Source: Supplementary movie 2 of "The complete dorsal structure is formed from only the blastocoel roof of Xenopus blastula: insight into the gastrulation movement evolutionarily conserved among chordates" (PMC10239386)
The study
The authors cut away defined parts of Xenopus laevis blastulae or early gastrulae with fine forceps, let the remainder develop, and ask which regions are needed to build dorsal structures (head, trunk and tail).

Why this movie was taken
It belongs to the endoderm-removal experiment. At an early gastrula stage the authors call ACE (anterior contact establishment), most of the yolky endoderm (ventral three-quarters in length) was taken out through the opened blastocoel roof in 1x Barth's solution over one hour, then the embryo was moved to 0.1x Barth's solution. The view is a single colour time-lapse of the embryo surface on a blue background, with no fluorescent marker; the colours are natural pigment and tissue. No clock, scale bar or labels are visible in the two frames checked; frame interval, temperature and exact filming start are not stated.

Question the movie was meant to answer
What happens to the form of an embryo after most of its yolky endoderm is removed at this stage?

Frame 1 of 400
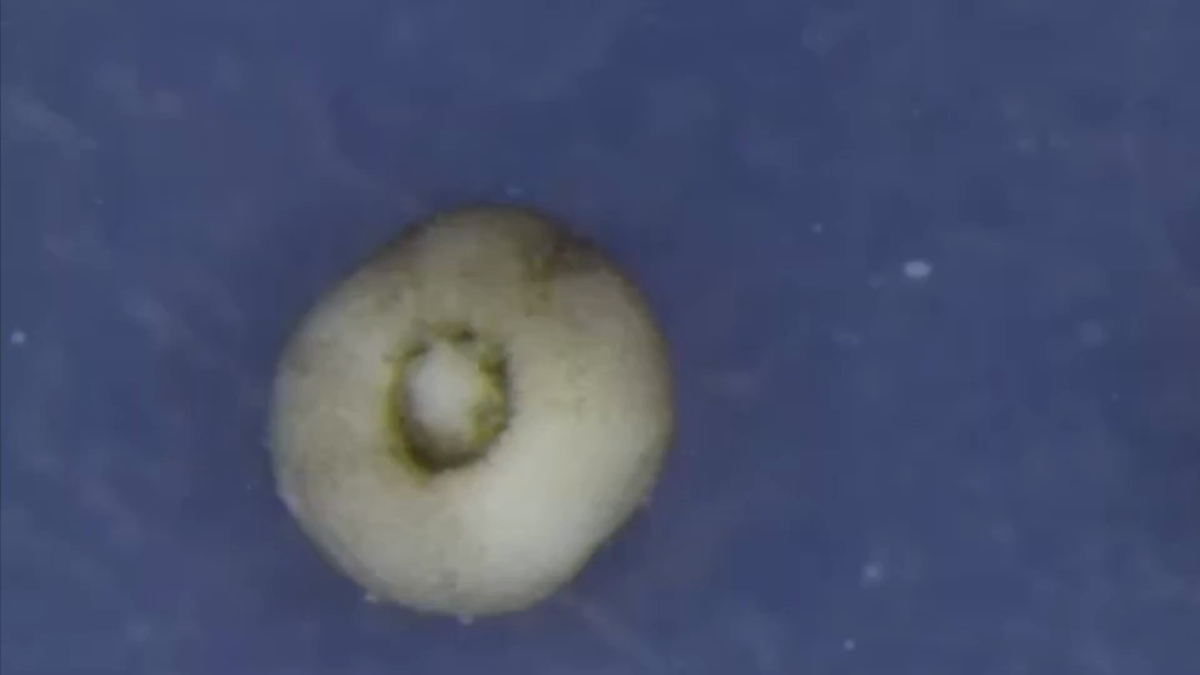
This is a Xenopus gastrula that has lost most of its yolky endoderm but keeps its outer ectoderm and the ring of marginal-zone tissue. Normally, bottle cells constrict their pigmented apices to mark the blastopore, mesoderm rolls in over the lip and migrates along the blastocoel roof, and ectoderm spreads by epiboly over the yolk. Convergence and extension of dorsal mesoderm and neural tissue then close the blastopore and lengthen the axis. The large endodermal cells are both an early source of mesoderm-inducing signals and a bulky core that itself moves inward. Removing them after anterior contact establishment, when leading dorsal tissue has met the overlying ectoderm, asks whether closure and axis formation still need that mass.

The embryo is still nearly spherical, with no visible neural plate or elongated axis. A dark-rimmed ring encloses a pale centre, most likely the blastopore around a plug of remaining yolky cells, with the dark edge reflecting pigment concentrated in constricted lip cells. A healing opening in the roof could also gather pigment at its edge, but the pale surrounding surface favours the vegetal side. The darker, uneven patch near the margin is perhaps animal ectoderm or wounded tissue. Dorsal cannot yet be assigned; the ring's behaviour should help decide.

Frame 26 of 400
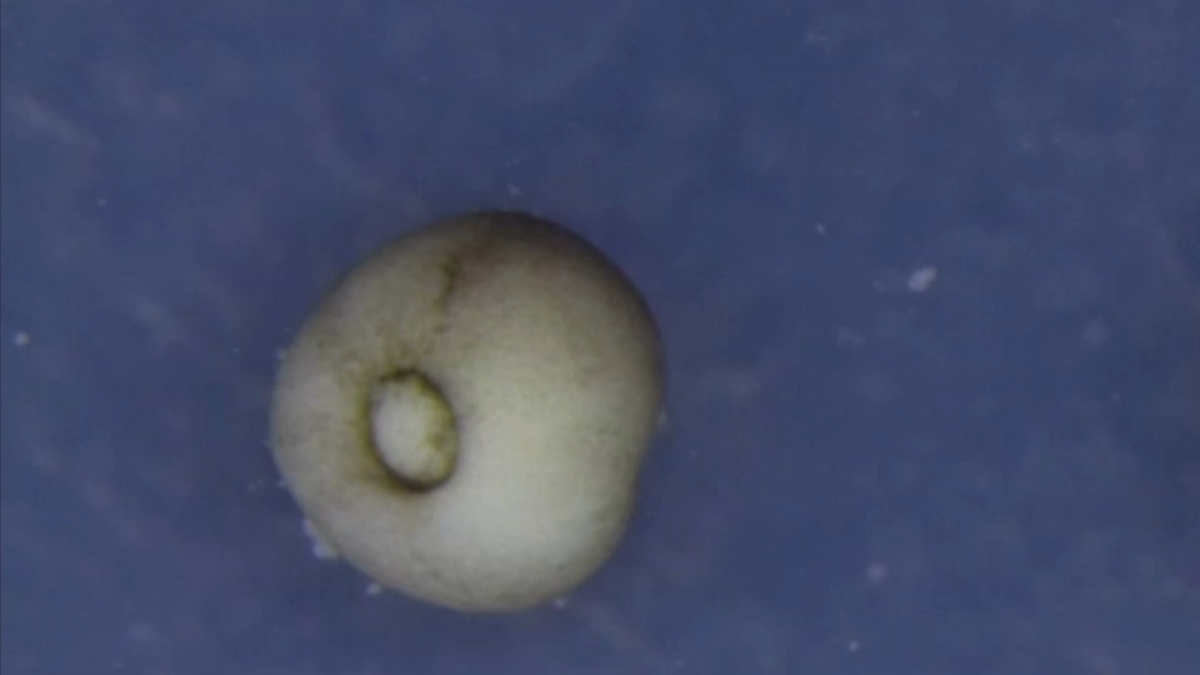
The marginal-zone tissue is closing the ring around its pale plug, so blastopore closure appears to continue without most of the yolky endoderm. The ring becomes smaller and its ragged rim smoother. The embryo also rolls, carrying the ring toward one side and foreshortening its width, but the ring's long dimension shrinks too, so some of the constriction is real. Fine pigment streaks converge on the rim, as expected if surface cells are drawn toward it; in intact gastrulae, convergent thickening and convergent extension of the involuting mesoderm supply much of this hoop-like force.

The broad dark patch has come into view as a narrow pigmented line running toward the ring. It may be a healing ectodermal seam, with contracting cells concentrating pigment, or an early midline furrow; its fate should separate these. A shallow dent appears in the far flank late in the interval, perhaps because the emptied interior supports the wall poorly. Rolling probably reflects shifting internal mass. No axis has yet elongated.

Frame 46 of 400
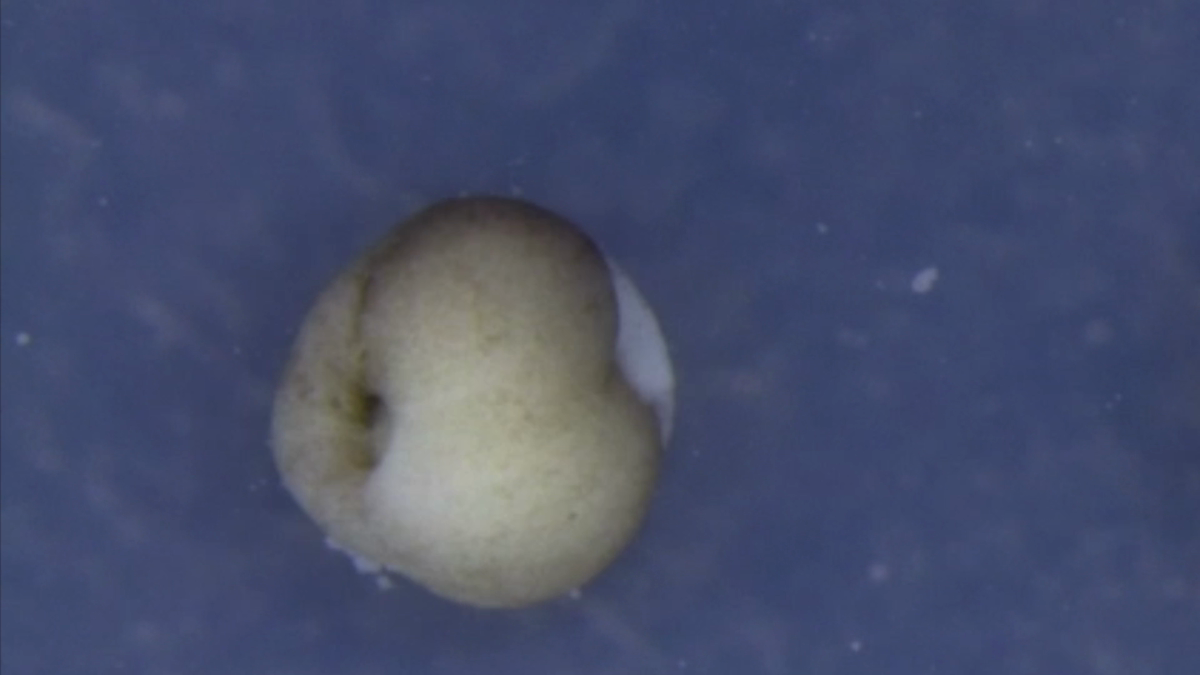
The marginal-zone tissue keeps constricting the blastopore without most of its yolky core. The ring's long dimension, which rolling should change little, falls steadily by about a third before the lip becomes hard to trace. The pale plug then nearly disappears into a dark depression as swelling flank tissue overhangs it. Mesoderm convergence probably drives the constriction, but the roll exaggerates the narrowing, so complete closure is not yet shown. The pigmented line persists and now forms a crease into the depression; seam and midline remain possible.

Roughly opposite the blastopore, the dent deepens into a notch and a smooth whitish mass turns into view. This changes my earlier reading: the notch may be the edge of the surgically opened roof rather than a simple collapse of an unsupported wall. The mass would then be exposed deep cells not yet covered by pigmented ectoderm, although extruded yolky cells or a membrane-bound, fluid-filled bulge remain possible. The overall form is lobed, with no clear axial elongation.

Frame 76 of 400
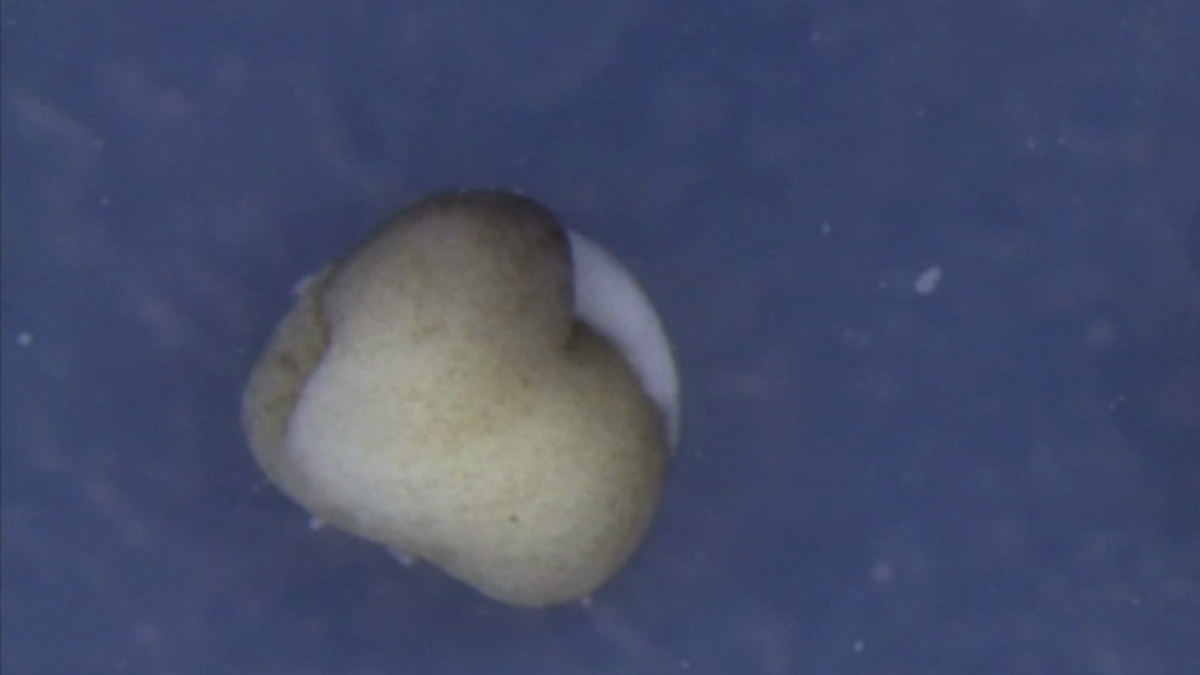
The embryo is becoming more strongly lobed as its remaining ectoderm and marginal-zone tissue deform around a depleted interior. The notch opposite the blastopore sharpens into a cleft and the flank beside the bottle-cell side straightens, while the body lengthens only slightly along the blastopore-to-notch direction. A surface pigment spot drifts toward the blastopore side, so rolling continues. The flank's overhanging edge moves somewhat further than the spot, suggesting that it also bulges, perhaps pushed by converging tissue beneath it.

That bulge and the roll hide the blastopore and most of the pigmented line, so neither closure nor the line's identity can be judged now. More of the whitish surface shows beyond the notch, partly through the roll. Its smooth, unpigmented face could be the inner ectoderm seen through the opened roof, as well as the exposed deep cells or bulge I suggested. If this is the opening, its edges have not visibly sealed. The lobes alone do not establish a head–tail axis.

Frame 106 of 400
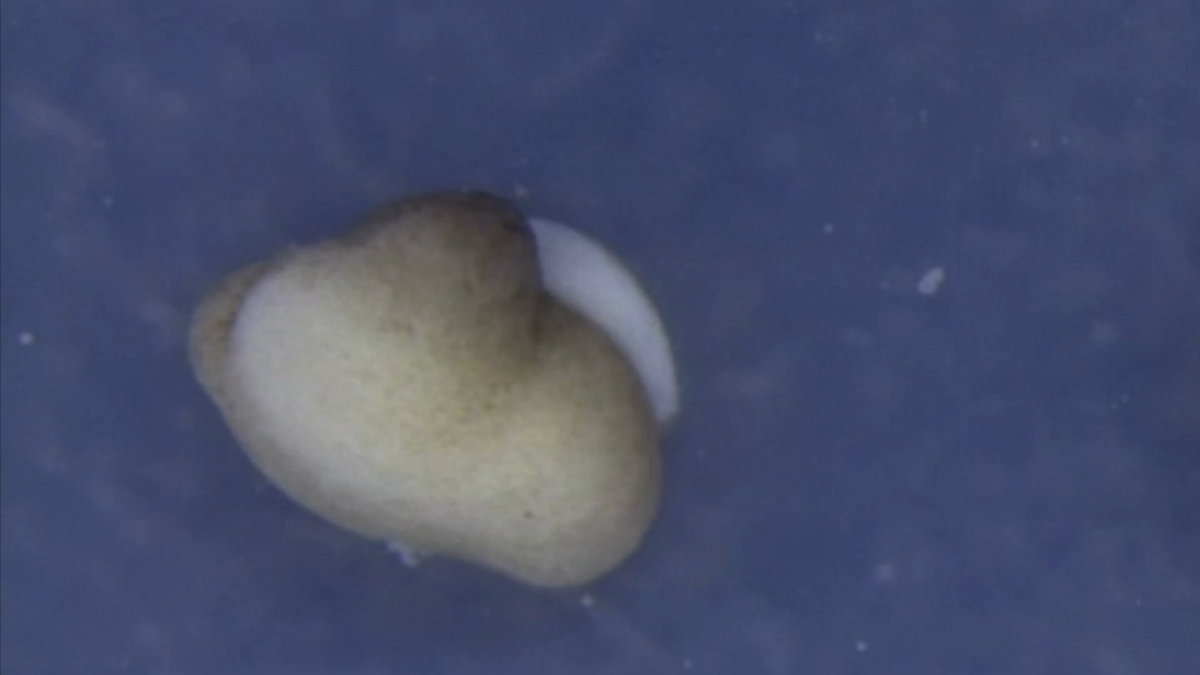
The embryo now begins to lengthen clearly, probably because converging and extending mesoderm and overlying ectoderm push the blastopore end outward despite the lost yolk. The body grows by roughly a sixth along its long direction, gradually at first and faster toward the end. The blastopore-side tip advances while the surface pigment spot shifts slightly the other way, so the tissue between them stretches apart; rolling alone fits this poorly. The nearby flank fills out and a shoulder forms behind the protruding tip, suggesting a posterior end, but neither a tail nor a neural fold can be identified.

The cleft opposite persists, and a shaded groove with pigment specks now runs from its apex into the body. The thin wall may be buckling, or cells there may be contracting their apices. The darkly pigmented lobe retreats, exposing more whitish surface while its outer rim barely moves, so this exposure is not evidence of swelling. Blastopore closure remains hidden as the overhang covers more of that end.

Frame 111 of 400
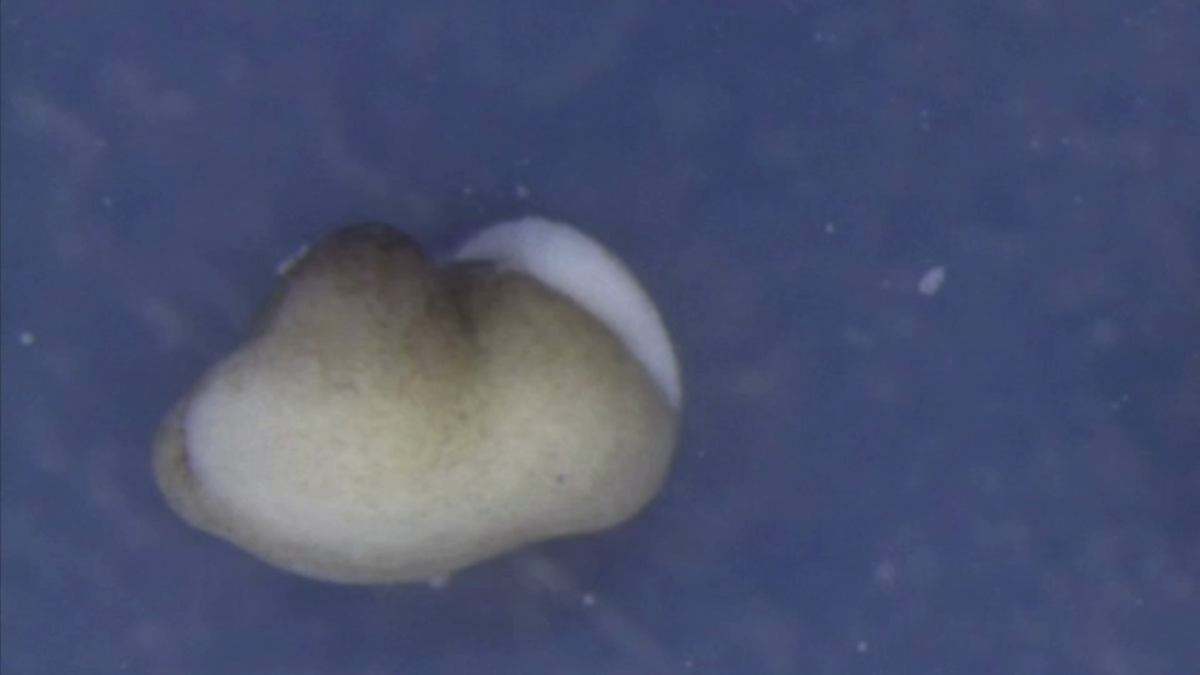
The embryo mostly turns as a unit in this short interval, with little new morphogenesis. The blastopore-side tip, the dark lobe and the specks beside the cleft swing the same way by about a third of a right angle, while distances between them change only slightly. The turn speeds up, with roughly 7° followed by about 21°. Only two new views cover it, however, so smooth and jerky rotation cannot be told apart. As nearby particles on the dish stay put, this is probably passive tipping as the lengthening, unevenly filled body shifts its balance; slow ciliary rotation is not excluded.

The tip-to-far-end length rises by less than a tenth, which fits continuing extension, but changing tilt could explain it. The turn brings the cleft into profile between the dark lobe and a rounded shoulder, so its apparent widening is not good evidence of active furrowing. The whitish surface shows further across the cleft while its outer rim barely moves, consistent with a rounded mass or inner wall behind the pigmented ectoderm. Some of the lobe's earlier "retreat" may have been rotation too. Blastopore closure remains hidden.

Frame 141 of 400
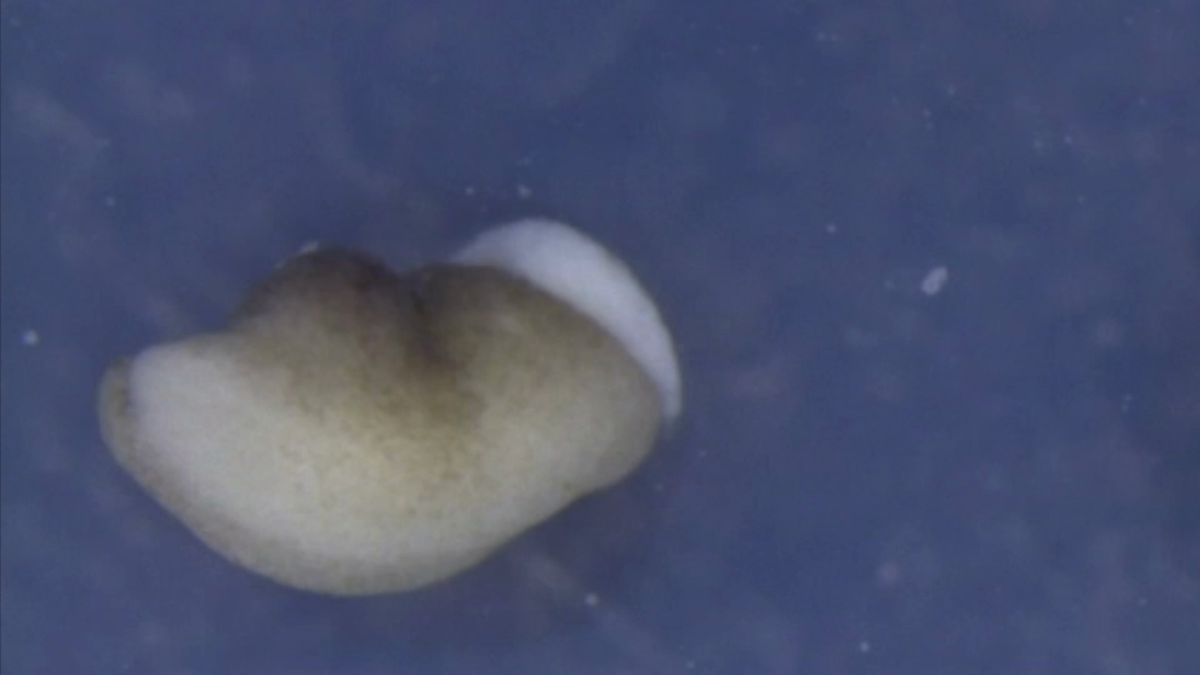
The embryo keeps lengthening and now bends into an arc, probably because converging and extending axial tissue is elongating a body with little yolk left to resist bending. The blastopore-side tip advances steadily while the opposite end stays nearly still, adding a little under a tenth to the length. The flank spot lies progressively farther from the tip until it nears the edge, so the intervening tissue is stretching. This strengthens my case for true extension.

The cleft side becomes concave and the opposite flank convex, as expected if one side lengthens more than the other or the cleft side is tethered. That asymmetry alone does not identify dorsal.

The body also rolls, bringing the cleft's pigmented groove farther into view, so its darkening and the dark lobe's lower profile need not mean apical constriction or resorption. The whitish rim barely moves, consistent with a rounded surface. A pigmented cap at the tip, creased off from the pale flank, may be blastopore lip; closure remains unseen, as do neural folds.

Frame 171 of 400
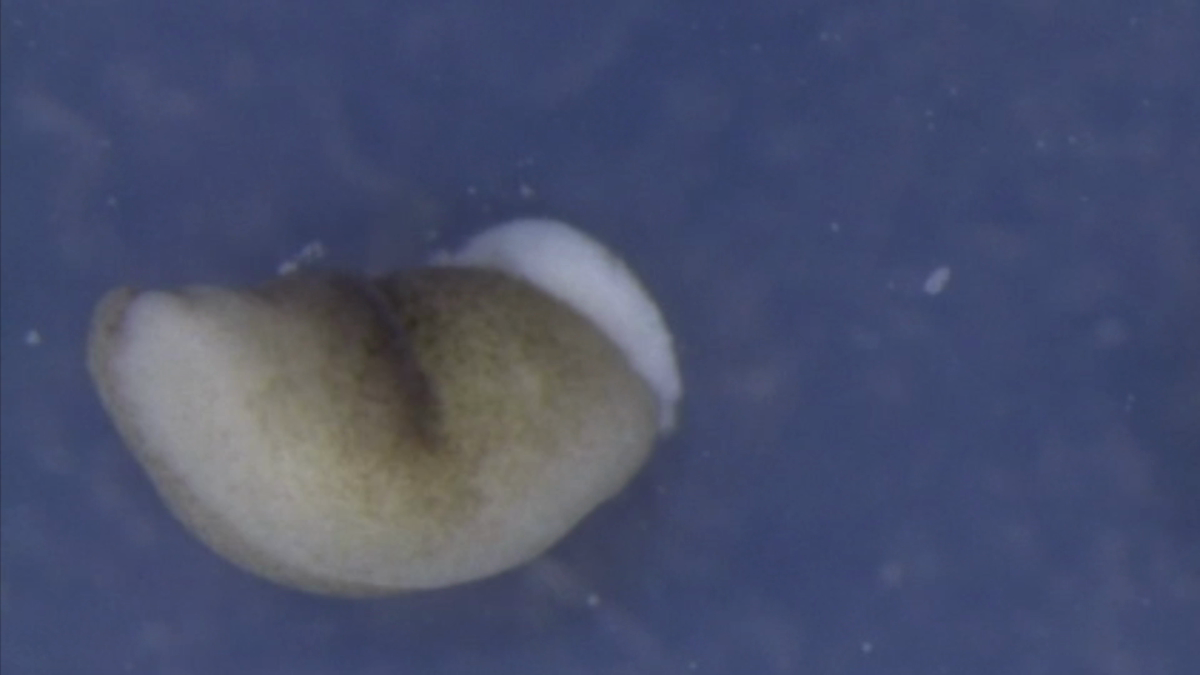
The embryo mainly folds along its pigmented groove while it continues to roll, and lengthening slows. The body gains only a few percent, with the far end and whitish rim nearly still. The groove sharpens steadily into a long, dark crease. Its inner end and the surrounding pigment boundary shift together toward the convex flank, so rolling accounts for much of the apparent lengthening. The crease also gains a crisp edge, suggesting that ectoderm is folding inward there, probably through buckling of a poorly supported wall, apical constriction, or wound edges being drawn together. A neural groove remains possible, but no paired neural folds are visible.

The blastopore-side tip swings gradually toward the cleft side as the dark lobe and notch sink out of profile. The cleft side is now almost straight, so my earlier concave arc was partly a product of viewing angle. The pigmented cap stays at the tip, but closure is still hidden, and the whitish surface shows no clear covering by ectoderm.

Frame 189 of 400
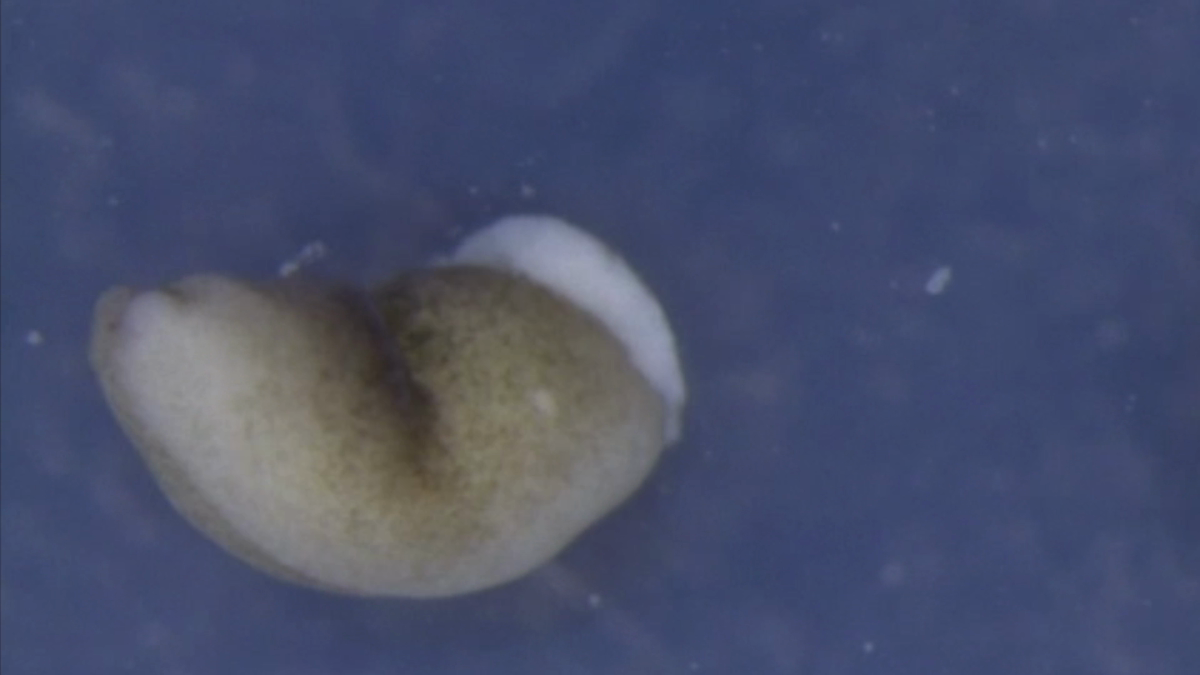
The body keeps rolling, carrying its ectoderm toward the convex flank, while the pigmented crease stays as a fold and the body barely lengthens. The pale flank spot and the pigment specks on both sides of the crease all shift toward that flank, at least as far as the crease's dark inner end does. Rolling can therefore account for the crease's apparent extension. Better evidence for folding is the embryo's edge, which now dips between two rounded shoulders where the crease meets it, though the changing view may exaggerate this too. The folded wall may be buckling inward over the emptied interior, with pigment crowding where cells contract. A neural groove looks less likely, because the crease crosses the long direction and lacks paired folds.

At the blastopore-side tip, the pigmented cap separates more clearly from a small knob beside it. The notch between them may be where blastopore lips meet, but no opening is resolved. The pale spot gradually brightens; it could be a raised cell cluster or only a surface glint. The whitish tissue remains uncovered.

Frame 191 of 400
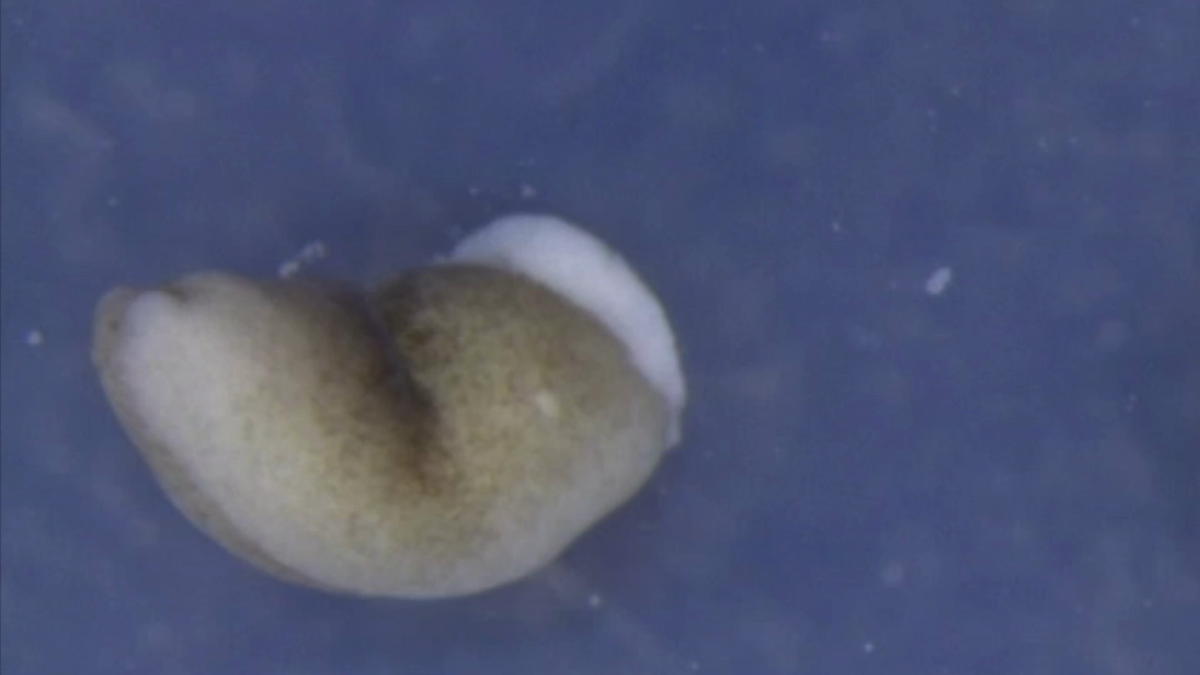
The embryo holds its folded shape over this very short interval, with no new morphogenesis that can be resolved. The ectodermal crease keeps its length and depth. Its inner end and the pale flank spot shift only marginally, no more than the slow drift already under way, and the blastopore-side tip, far end and whitish rim stay in place. The slight change in the crease's tone accompanies a brightness change across the whole field, so it is not evidence of further pigment concentration.

This steadiness suggests that the wall is folding gradually rather than by a sudden collapse or snap. Slow buckling over the depleted interior, sustained apical contraction and wound-edge closure all remain compatible with that. The pigmented cap and neighbouring knob still show no resolved opening between them, and ectoderm has not visibly advanced over the whitish tissue, so neither blastopore closure nor sealing of the presumed roof opening can be judged.

